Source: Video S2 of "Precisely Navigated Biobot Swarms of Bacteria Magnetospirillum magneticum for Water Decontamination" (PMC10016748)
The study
The authors culture the magnetotactic bacterium Magnetospirillum magneticum AMB-1, which makes magnetite crystals (magnetosomes) inside the cell, apply an external magnetic field, and test the bacteria for removing the pesticide chlorpyrifos from water.

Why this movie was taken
It is the motion study in distilled water (DW), one of several liquids compared. Cells grown in medium were centrifuged and transferred to DW. Two pairs of coils on an inverted microscope table produce a rotating magnetic field (3 Hz, 5 mT), steered by hand with a joystick. Filmed with a 100× Nikon microscope; no fluorescent marker is described. Four panels, each with a joystick icon whose red arrow gives the commanded direction: right (top left), up (top right), left (bottom left), down (bottom right). Red overlays mark tracking, done in NIS Elements software. Scale bar 10 µm. Frame interval not stated.

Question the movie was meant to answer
How do the bacteria in distilled water move when the field is steered in each of four directions?

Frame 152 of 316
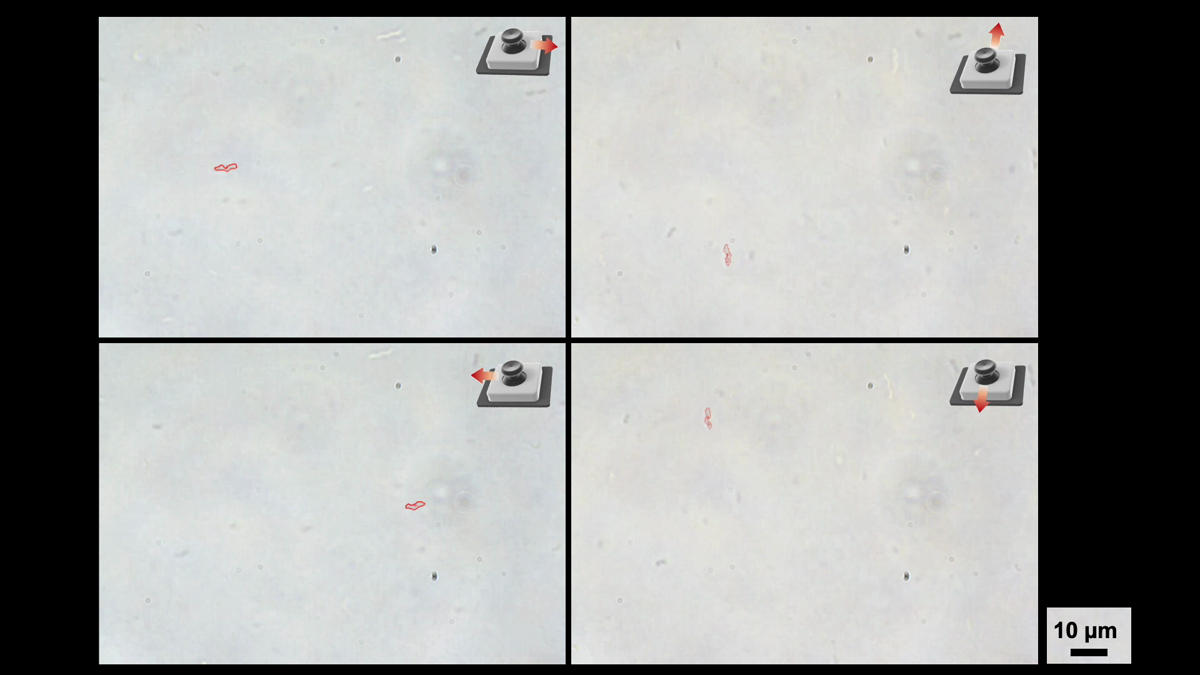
Each panel shows *Magnetospirillum magneticum* AMB-1, a spiral bacterium that carries a chain of membrane-bound magnetite crystals, the magnetosomes. From other work, the chain is anchored along the long axis by the actin-like protein MamK and acts as a compass needle: an external field turns the whole cell, while a flagellum at each pole, driven by ion flow, supplies thrust. Neither magnetosomes nor flagella are resolved here.

The experiment asks whether cells moved from medium into distilled water, which lacks nutrients and is strongly hypoosmotic, still follow a steered field. Because this field rotates at 3 Hz, movement could come from flagellar swimming, from magnetic torque rolling the body along a surface, or from both. A field pulling on a chain that lies along the body should turn the cell end over end more readily than spin it about its long axis.

The tracked bodies already lie roughly along the commanded axis, horizontal for right and left, vertical for up and down. A pale, wavy body near the top edge, about 6–6.5 µm long and probably another cell, shows the same switch, suggesting magnetic torque rather than chance. The tracked outlines span about 5.5–6 µm, at the long end for AMB-1 (motile cells averaged 4.7 ± 1.9 µm in growth medium, PMC11293504), so they could be long single cells, a dividing pair, or partly optical halo. Many fainter bodies are not clearly aligned. Alignment reveals the axis, but not yet direction, speed or whether the flagella are working.

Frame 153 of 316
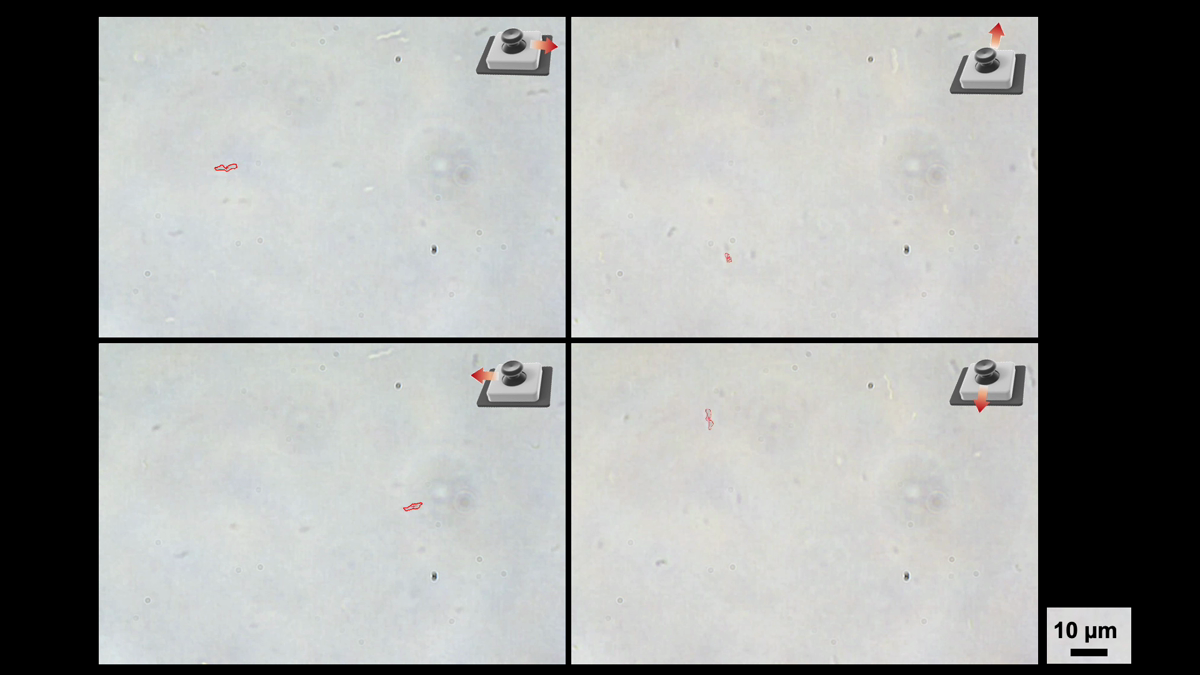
The tracked AMB-1 cells keep their commanded axes over this single frame step, as expected if magnetic torque on the magnetosome chains keeps overcoming the random rotation caused by thermal motion. Net travel is barely measurable. The leftward-steered cell shifts about half a micrometre the commanded way, while the rightward- and downward-steered cells stay nearly in place. Steps this small are within the jitter of the outlines, so they do not yet show propulsion.

In the upward-steered panel the outline shrinks to a small patch, but a faint body still extends beyond it along the same axis, so the cell has not shortened. Its contrast probably fell below the tracking threshold, perhaps because the spiral body rolled or tilted slightly out of focus under the rotating field. The long wavy body also holds its orientation. So far the evidence supports sustained alignment, but cannot separate flagellar swimming from magnetically driven rolling.

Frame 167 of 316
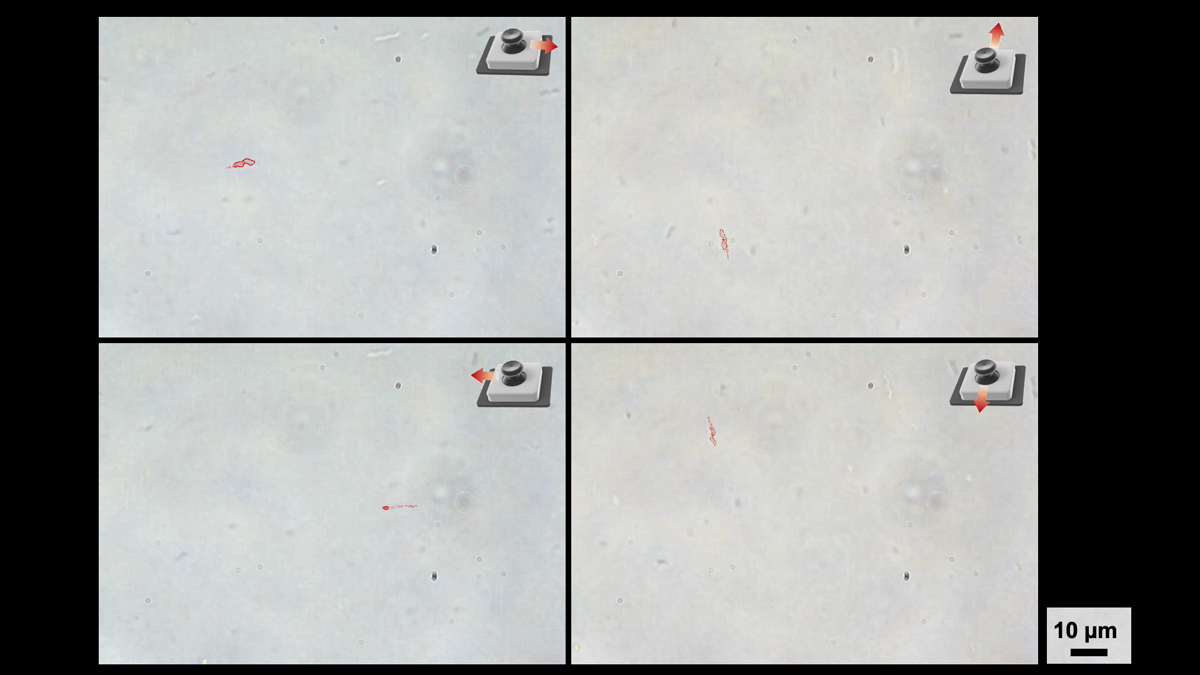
The AMB-1 cells now show directed travel in distilled water. Over these 14 frames, each tracked cell advances steadily along its long axis in the commanded direction: about 5 µm rightward, 4 µm upward, 5–6 µm leftward at the leading end and 4 µm downward, without visible reversals. This goes beyond the alignment seen earlier, since thermal jitter would not carry all four cells the commanded way.

They are not alone. In every panel many untracked bodies, often faint and out of focus, also travel the commanded way, some by only about 1 µm and others by 6–8 µm. Such a spread within one field argues against a steady current carrying everything at one rate. A few bodies do not follow: one dark body in the rightward panel edges leftward, and others, such as the wavy one, pivot or tremble in place and are probably attached. These stay-at-home bodies also argue against stage drift.

Magnetic torque probably sets the heading, but the source of thrust is still open. The rightward and downward cells stay elongated, which fits lengthwise swimming better than full end-over-end tumbling. The leftward cell's shrinking outline could be tilt or lost contrast. Without a frame interval, speed cannot be compared with the 3 Hz rotation.

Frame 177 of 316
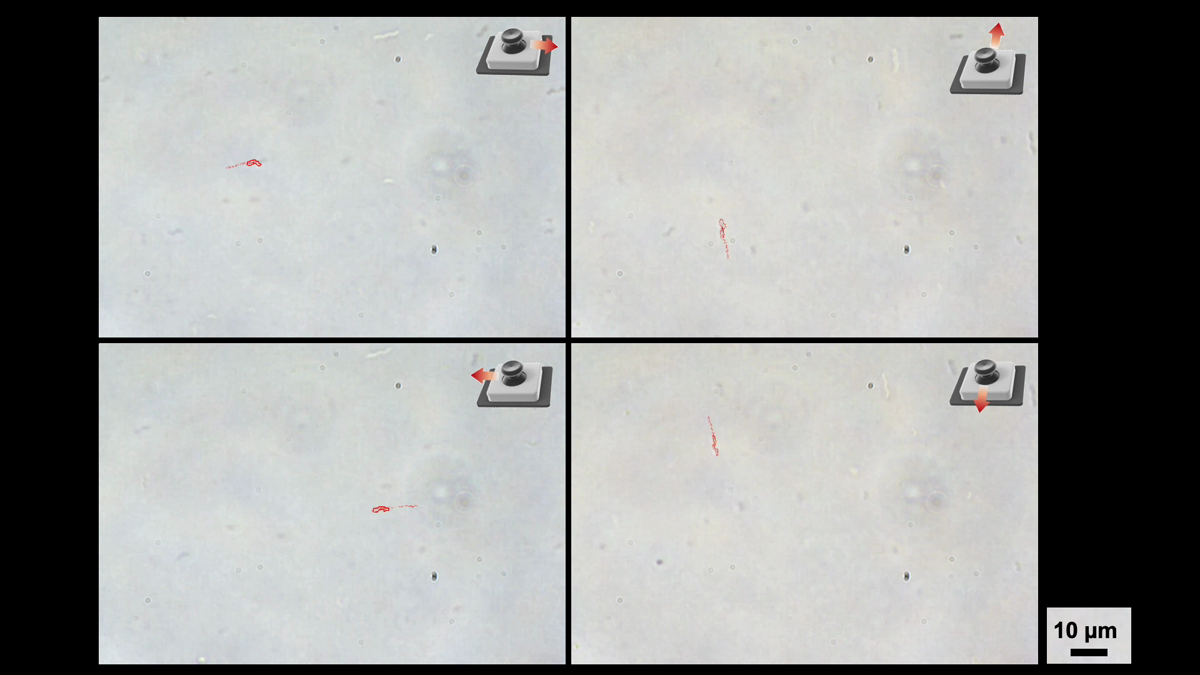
The AMB-1 cells keep travelling in distilled water, each still going the commanded way. Over these 10 frames their leading ends advance about 2 µm rightward and 2.5–3 µm in the other three directions, roughly the earlier pace per frame. The untracked body in the rightward panel also moves right by about 2 µm. Such similar, reversal-free progress suggests that magnetic torque still dominates heading and the transfer has not abruptly stopped movement.

The leftward cell's outline returns to a two-lobed, elongated shape about 5 µm long, so its earlier shrinkage was not real shortening. The rightward outline is now short instead, which weakens my use of its elongation against tumbling. A spiral body rolling or tilting through focus could cause both changes.

All four paths lean slightly counterclockwise of the command. Uniform flow would push them one way; a small coil–camera misalignment or surface rolling could explain the lean. Thrust remains unresolved between flagella and field-driven rolling.

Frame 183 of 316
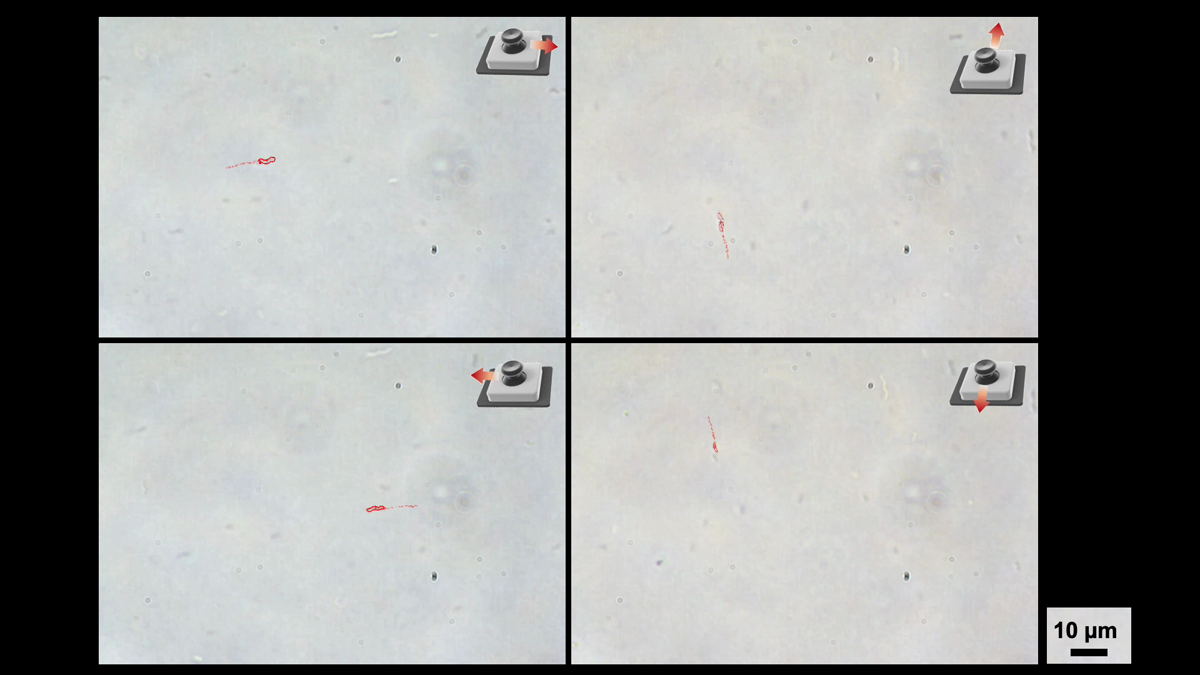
The tracked AMB-1 cells keep advancing the commanded way in distilled water, with no visible reversal or turn. Over these six frames the upward and leftward fronts gain 1.5–2 µm, close to the earlier pace per frame, and the untracked pale body in the rightward panel gains a similar amount. The rightward outline jumps about 4 µm at the front because it recovers the forward half of the cell, and is not evidence of faster thrust. Heading and thrust therefore remain stable, with no sign yet of exhaustion or osmotic failure over this short stretch.

The rightward outline regains its elongated shape, while the downward outline shrinks onto the rear although a pale body still extends ahead of it. This points to patchy contrast along a spiral body, perhaps as it turns or tilts through focus, so the short rightward outline in my last note was weak evidence for tumbling. Persistent lengthwise travel fits swimming better, but flagellar and field-driven thrust still cannot be separated without a field-off or non-motile control.

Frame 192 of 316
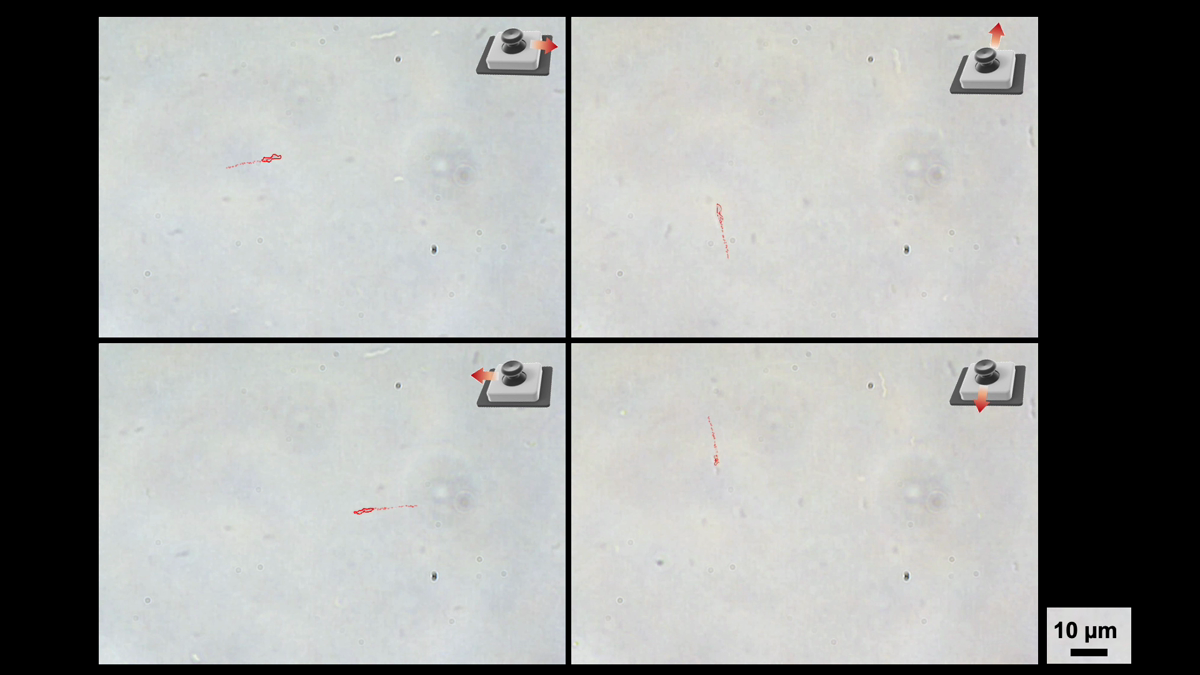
The AMB-1 cells hold their commanded courses in distilled water, still without visible reversal. Over these nine frames the leading ends gain about 1.5 µm rightward, 2–2.5 µm upward and 3–3.5 µm leftward. The downward outline lengthens and then shrinks again onto the rear of a body that extends faintly ahead; compared at its short phases, the cell gains about 3–4 µm. The untracked pale body in the rightward panel again moves about as far as its tracked neighbour.

The rightward and leftward bodies now tilt counterclockwise of the command, the same way their paths lean. A cell that rolled sideways along the glass would drift off its own axis. These cells seem to travel where they point, so a field slightly rotated relative to the camera now looks likelier than surface rolling for the lean, although a wobbling spiral also changes its apparent tilt.

The leftward outline bends and straightens again, as a spiral might while it turns about its long axis. From other work, rotating flagella make a swimming body counter-rotate; here that link is a guess.

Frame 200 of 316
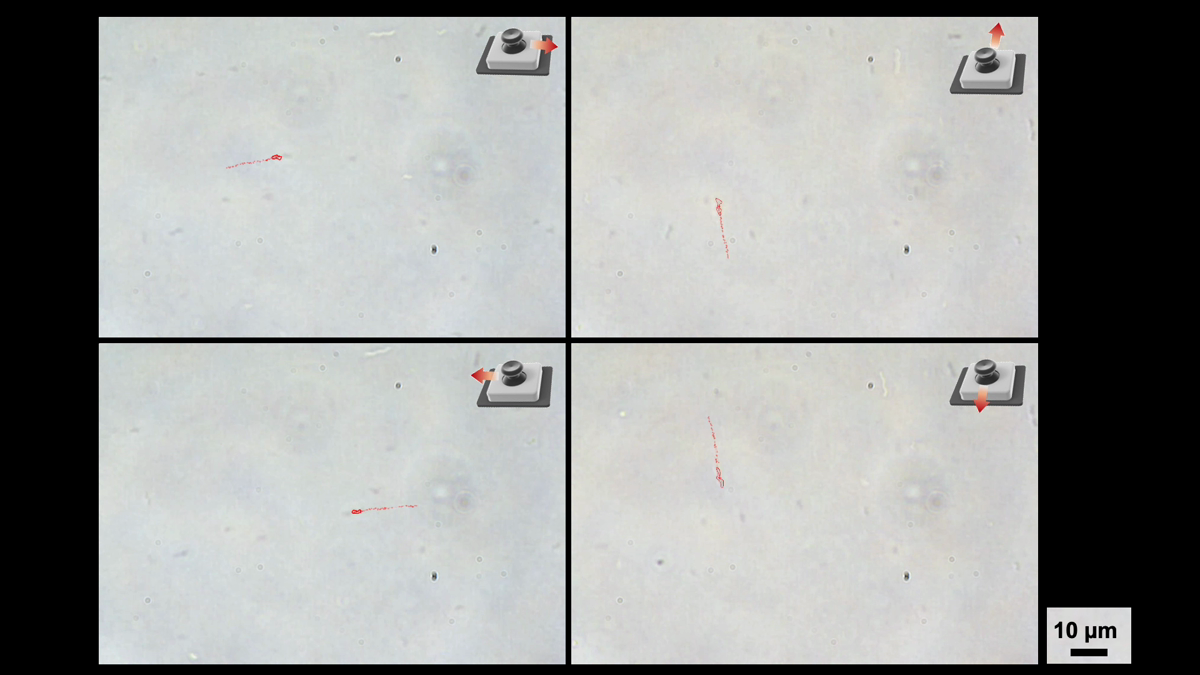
The AMB-1 cells keep cruising where the field points them in distilled water, with no visible stop or reversal. Over these eight frames the body fronts gain about 2.5 µm rightward and leftward and 1.5 µm upward; the untracked pale body in the rightward panel again nearly matches its neighbour.

The downward outline leaps forward mid-interval, then creeps on at the usual pace. This is the tracker recovering the rest of the body, not a burst of thrust: the outline's rear gains only about 3 µm.

The rightward and leftward outlines shrink onto the rear of bodies that still extend faintly ahead, again fitting a spiral that rolls or tilts as it advances. The downward body now also tilts counterclockwise of its command, along its path, supporting a slightly rotated field over sideways surface rolling. Magnetic heading and steady lengthwise travel remain clear, but flagellar and field-driven thrust cannot yet be separated.

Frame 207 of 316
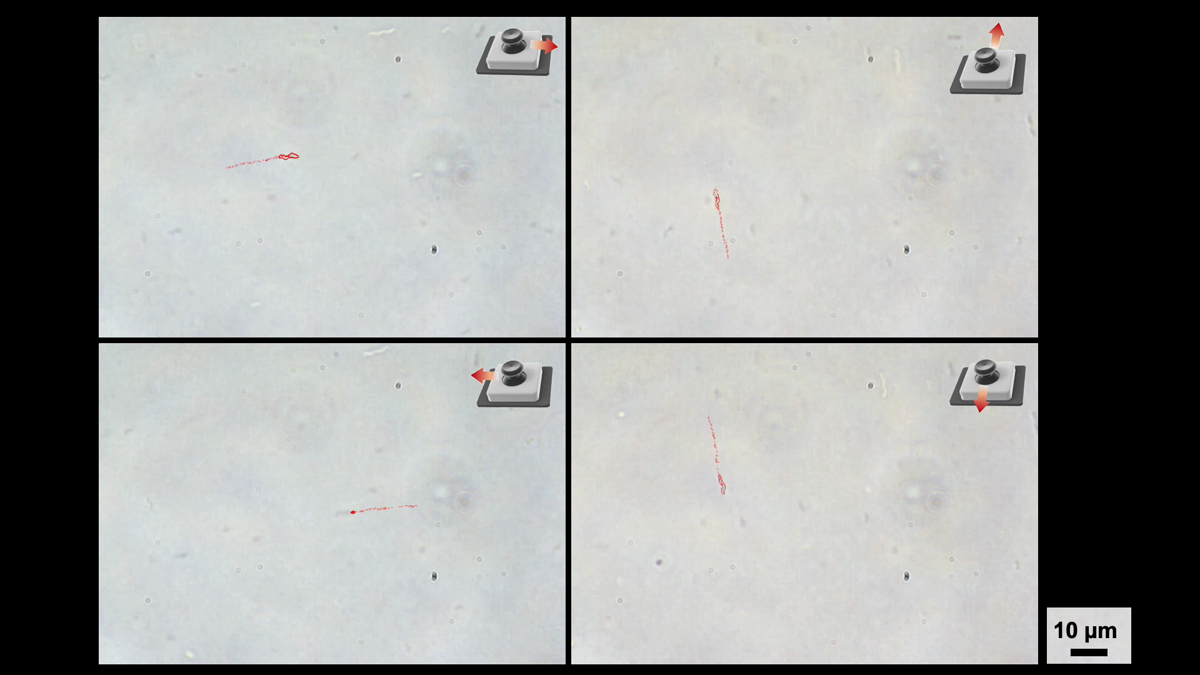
The AMB-1 cells continue along their commanded headings in distilled water, with no visible stop or turn. Over these seven frames the body fronts advance about 2.5 µm upward, 2 µm rightward and 1.5–2 µm downward; the leftward outline gains about 2 µm at its rear, while its faint front is hard to place. The untracked pale body in the rightward panel gains about 2.5–3 µm.

Each path now totals roughly 15–18 µm. Such even progress in opposite directions argues against a steady current adding much to the motion. The four tracked cells share a pace, but the cells around them do not: the other bodies following the command gain anything from about 0.5 to 3.6 µm in the same interval. Rotation locked to one 3 Hz field would be expected to move similar cells at more similar rates, whereas flagellar speeds usually vary between cells, so this spread leans toward flagella. Differences in size, or in distance from the glass, could also spread field-driven speeds, so thrust is unsettled.

The upward cell's outline shortens for a couple of frames and lengthens again while the cell moves on. Its contrast may change as the spiral turns, but without a frame interval this flicker cannot be tied to the field's rotation.

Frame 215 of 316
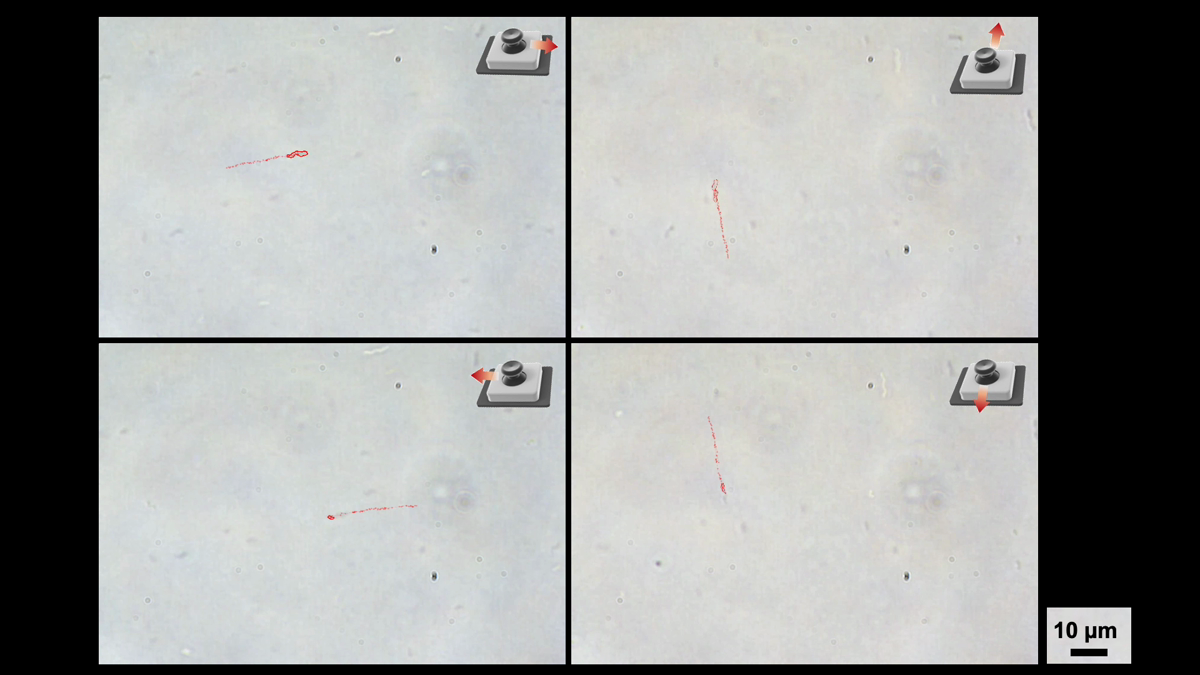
The AMB-1 cells keep following the steered field in distilled water, with no visible stop or reversal. Over these eight frames the rightward and upward fronts each gain about 2.5 µm. The downward outline lengthens forward by about 2.5 µm, then shrinks to the rear of a faint body one frame later, so that cell is still advancing.

The leftward cell's traced patch moves about 6 µm, but it shifts from the rear to the whole two-lobed body, then to the front, leaving a faint body behind. Its true gain is probably nearer 2.5–3 µm. Different parts of the spiral may be coming into focus as it tilts or rolls.

Untracked cells keep travelling the commanded way in all four panels at unequal rates, so the heading response is shared by a population while the pace belongs to the individual cell. A dark body in the rightward panel meanwhile keeps moving leftward against the command on a gently curving course, and another wanders across the downward panel in an arc. Neither flow nor the steered field explains such courses, so these two bodies, if they are AMB-1, probably swim with flagella and respond weakly to the field.

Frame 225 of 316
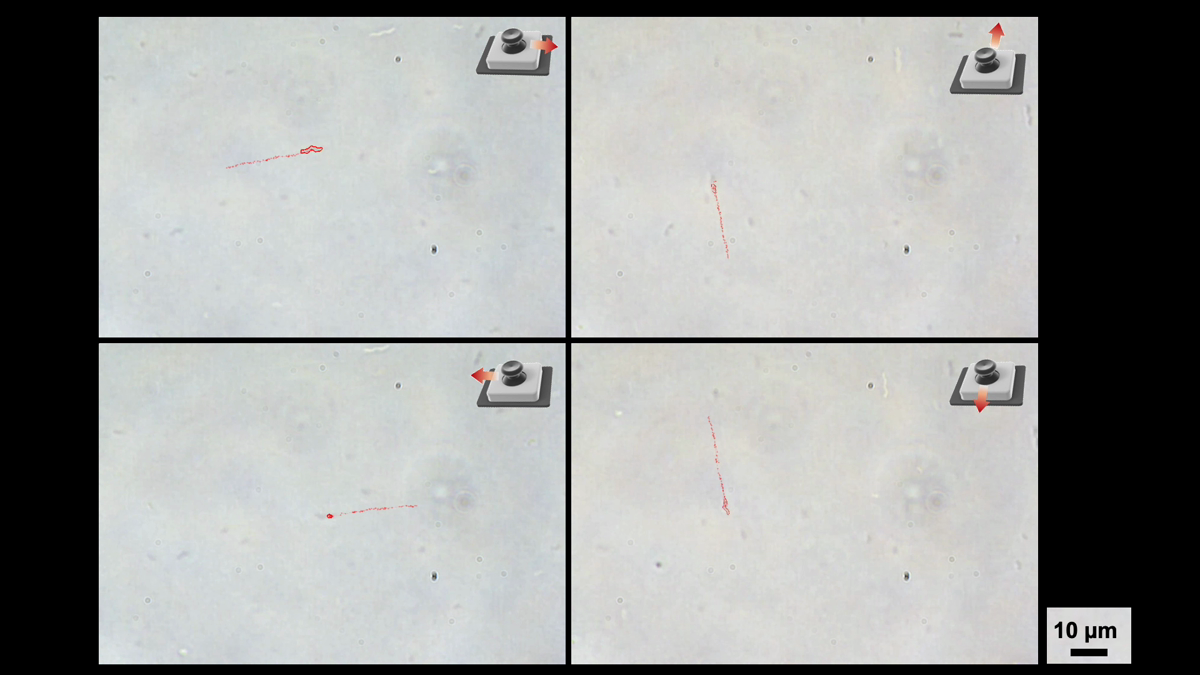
The AMB-1 cells keep advancing under magnetic steering in distilled water, with no visible stop or reversal. The rightward cell's front gains about 4 µm over these ten frames, and the downward cell's rear about 3–4 µm. The downward front seems to jump further only because the outline again covers the faint body ahead. The upward and leftward outlines first lengthen, then shrink to small patches, so their smaller net gains probably reflect lost contrast rather than slowing.

The rightward cell now shows two bends along its body, consistent with the spiral shape that would let rotation about the long axis push it through water. The steered field is poorly placed to cause that spin, since it pulls on a chain thought to lie along the same axis; flagella, which from other work make the body counter-rotate, would do it more naturally. A rotating field would sooner tip the body end over end, and no regular tipping or spinning of the tracked body is visible, although a rotation too fast for the frame interval could be missed. Both sources of thrust remain possible.

